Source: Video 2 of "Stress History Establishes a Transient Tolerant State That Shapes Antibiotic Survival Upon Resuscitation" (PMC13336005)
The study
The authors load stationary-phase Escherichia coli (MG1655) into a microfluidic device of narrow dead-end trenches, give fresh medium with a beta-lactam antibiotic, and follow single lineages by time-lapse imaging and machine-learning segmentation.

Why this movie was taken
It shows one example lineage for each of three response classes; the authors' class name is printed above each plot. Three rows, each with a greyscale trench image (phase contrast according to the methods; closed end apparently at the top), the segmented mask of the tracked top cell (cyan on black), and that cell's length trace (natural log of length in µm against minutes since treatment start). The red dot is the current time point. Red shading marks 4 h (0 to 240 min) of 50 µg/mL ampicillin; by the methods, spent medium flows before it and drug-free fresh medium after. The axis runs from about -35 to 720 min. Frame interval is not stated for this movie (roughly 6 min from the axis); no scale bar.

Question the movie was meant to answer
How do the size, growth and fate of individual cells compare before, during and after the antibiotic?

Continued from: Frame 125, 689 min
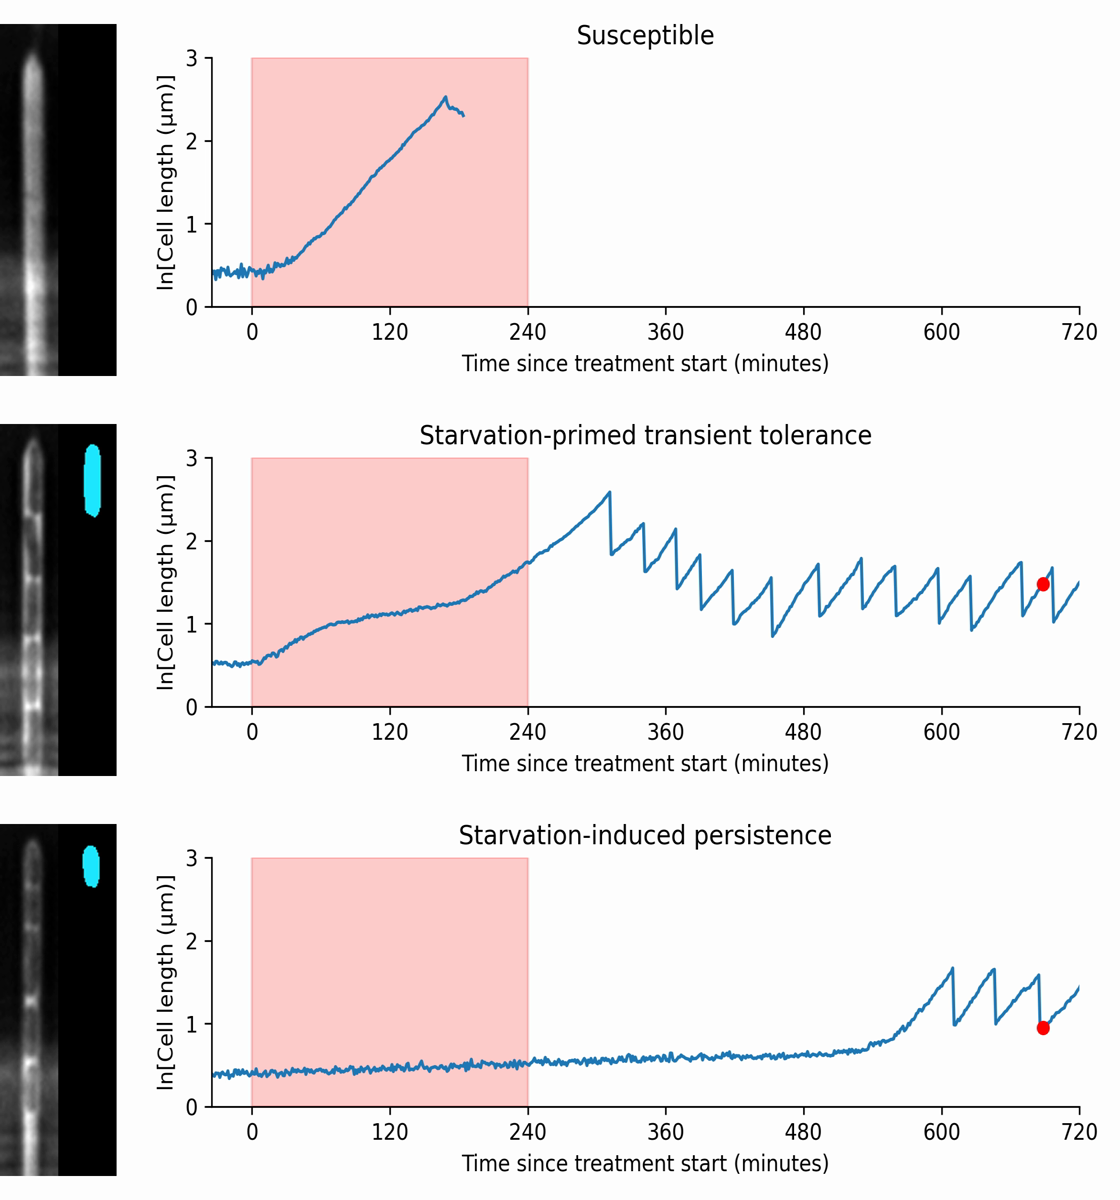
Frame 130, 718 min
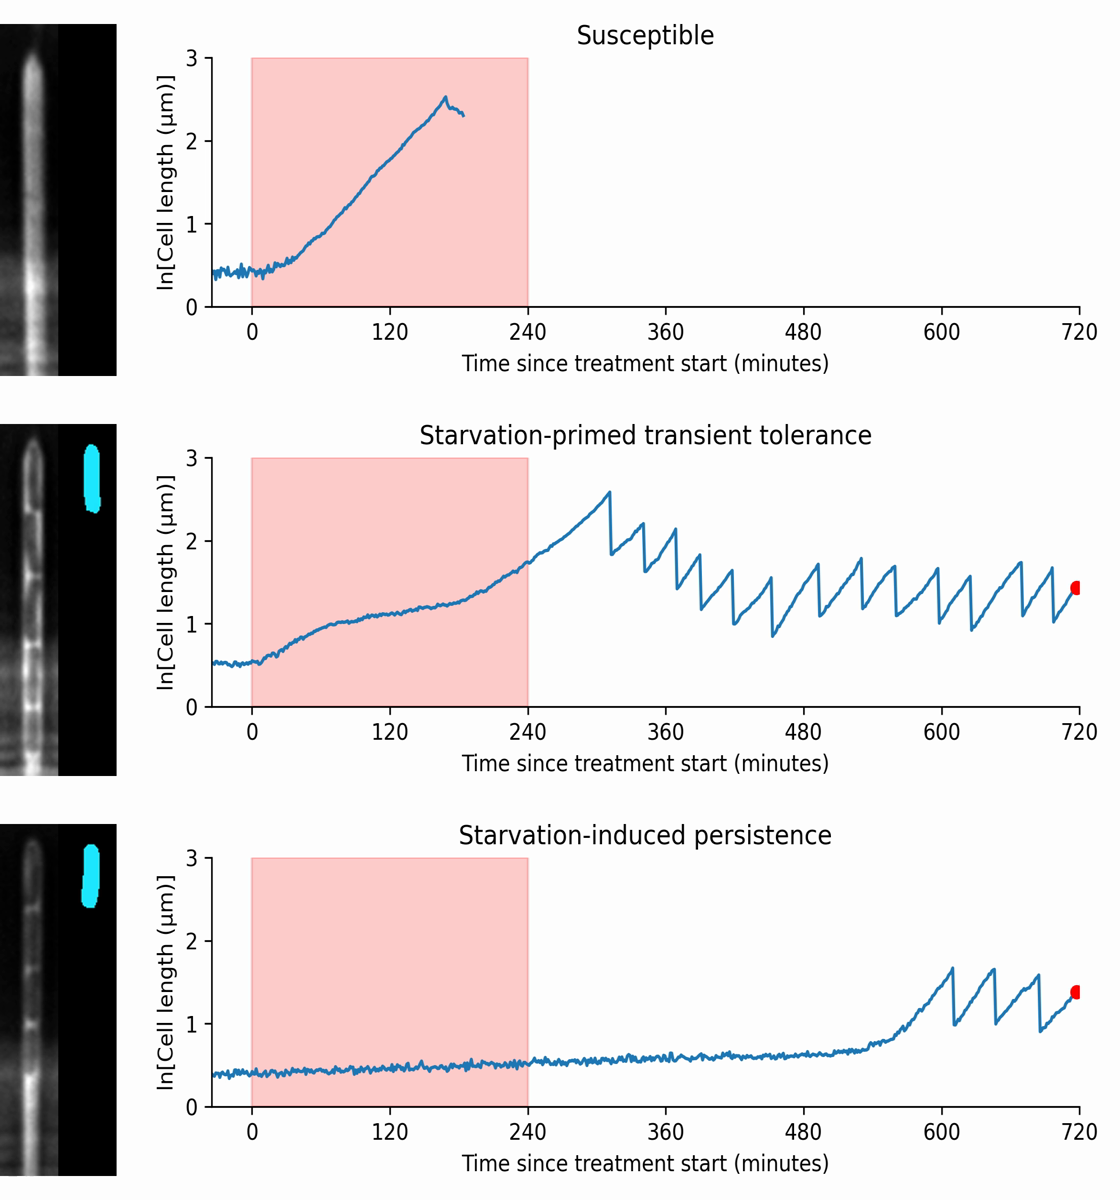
Both surviving lineages end the movie growing and dividing, about eight hours after ampicillin left. The tolerant cell divides between 695 and 700 min, after a cycle of roughly 27 minutes that added about 2.4 µm. Its daughter starts near 2.8 µm and reaches about 4.2 µm, doubling every 35 minutes or so. The former persister lengthens from 2.6 to about 4.0 µm without dividing. Its doubling time is about 45 minutes, close to its previous cycle and somewhat longer than the 37 minutes of its first, so its growth capacity may not yet match the tolerant lineage's. Dark relatives extend outward from both tracked cells. The susceptible trench remains a still picture from about 193 min, so its late state is unknown.

In these examples, fast growth under drug ended in lysis, both in the susceptible cell and in cells beside the two survivors, while restrained growth or prolonged dormancy preceded survival. Lower wall turnover during exposure probably links the two survivors, but one lineage per class and a few neighbours cannot establish cause. Neither survivor shows inherited resistance; both look like temporary physiological states, though no second ampicillin dose tests this.

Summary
Starved *E. coli* re-enter growth when nutrients restart biosynthesis, but ampicillin blocks crosslinking of new wall, so growth under the drug is dangerous. All three cells begin short (1.5 to 1.7 µm) and arrested.

The susceptible cell starts elongating at about 20 min, doubles every 45 to 50 minutes without dividing and peaks near 12 µm at about 168 min. It pales suddenly between 164 and 169 min, almost certainly by lysis, and its ghost is gone by 187 min. The tolerant cell starts at 6 to 12 min, slows from about 70 min, and speeds up again from 180 to 190 min with drug still present. It first divides at 309 to 315 min, at about 13 µm, and sheds its excess length through rapid divisions by about 450 min. The persister stays compact through treatment, leaves arrest at about 500 to 530 min and first divides near 610 min. Cells beside both survivors wake, elongate and pale between about 152 and 187 min, so drug and nutrients reach those trenches.

Probably, reduced wall turnover protected both survivors, while PBP3 inhibition, perhaps with SOS, delayed division.

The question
Before treatment, the cells are similarly small and do not grow (-35 to 0 min). During treatment, one filaments quickly and dies (105 to 187 min), one grows slowly and then faster (29 to 240 min), and one barely changes. Afterward, the tolerant cell filaments further, divides and returns to about 3 µm births (280 to 531 min), while the persister resumes growth hours later and divides without filamenting (531 to 718 min).

The movie answers clearly for these three lineages, but only partly for the classes. It shows one chosen example each, gives no frequencies, and cannot identify mechanism. Lysis is inferred from lost contrast, without a permeability marker, and the susceptible trench becomes a still picture after about 193 min, so later regrowth there is not tested.

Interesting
First, the tolerant cell wakes before the susceptible one, then brakes and re-accelerates under ampicillin. Its immediate neighbour does not brake: it doubles about every 45 minutes to 5.5 µm, shortens, stalls and then pales at 181 to 187 min. The brake is therefore a property of the cell, not the trench. A transient stress programme or wall repair could explain it, but the cause is a guess, and growth rate need not decide survival: in a uropathogenic isolate, ampicillin killing was independent of single-cell growth rate (PMC12864937). Reporters for RpoS, Rcs or ppGpp, fluorescent D-amino acids, and longer drug exposure would test whether the brake protects or only postpones lysis.

Second, the persister lengthens by 20 to 25% over eight hours before rapid growth, while a companion in its trench wakes by about 45 min and pales at 152 to 158 min. The drift exceeds noise, but slow synthesis, swelling or segmentation bias remain possible. Translation and wall-labelling probes, with drug-free starved cells as controls, could separate these.

Third, the susceptible cell grows steadily until abrupt failure near 12 µm, yet the tolerant filament passes that length intact and later restores its size by adding 2 to 3.5 µm per cycle, almost regardless of birth length. This suggests that wall condition matters more than length, and that size control survives filamentation. Confidence is moderate with single lineages; many lineages with wall and FtsZ labels would test it.

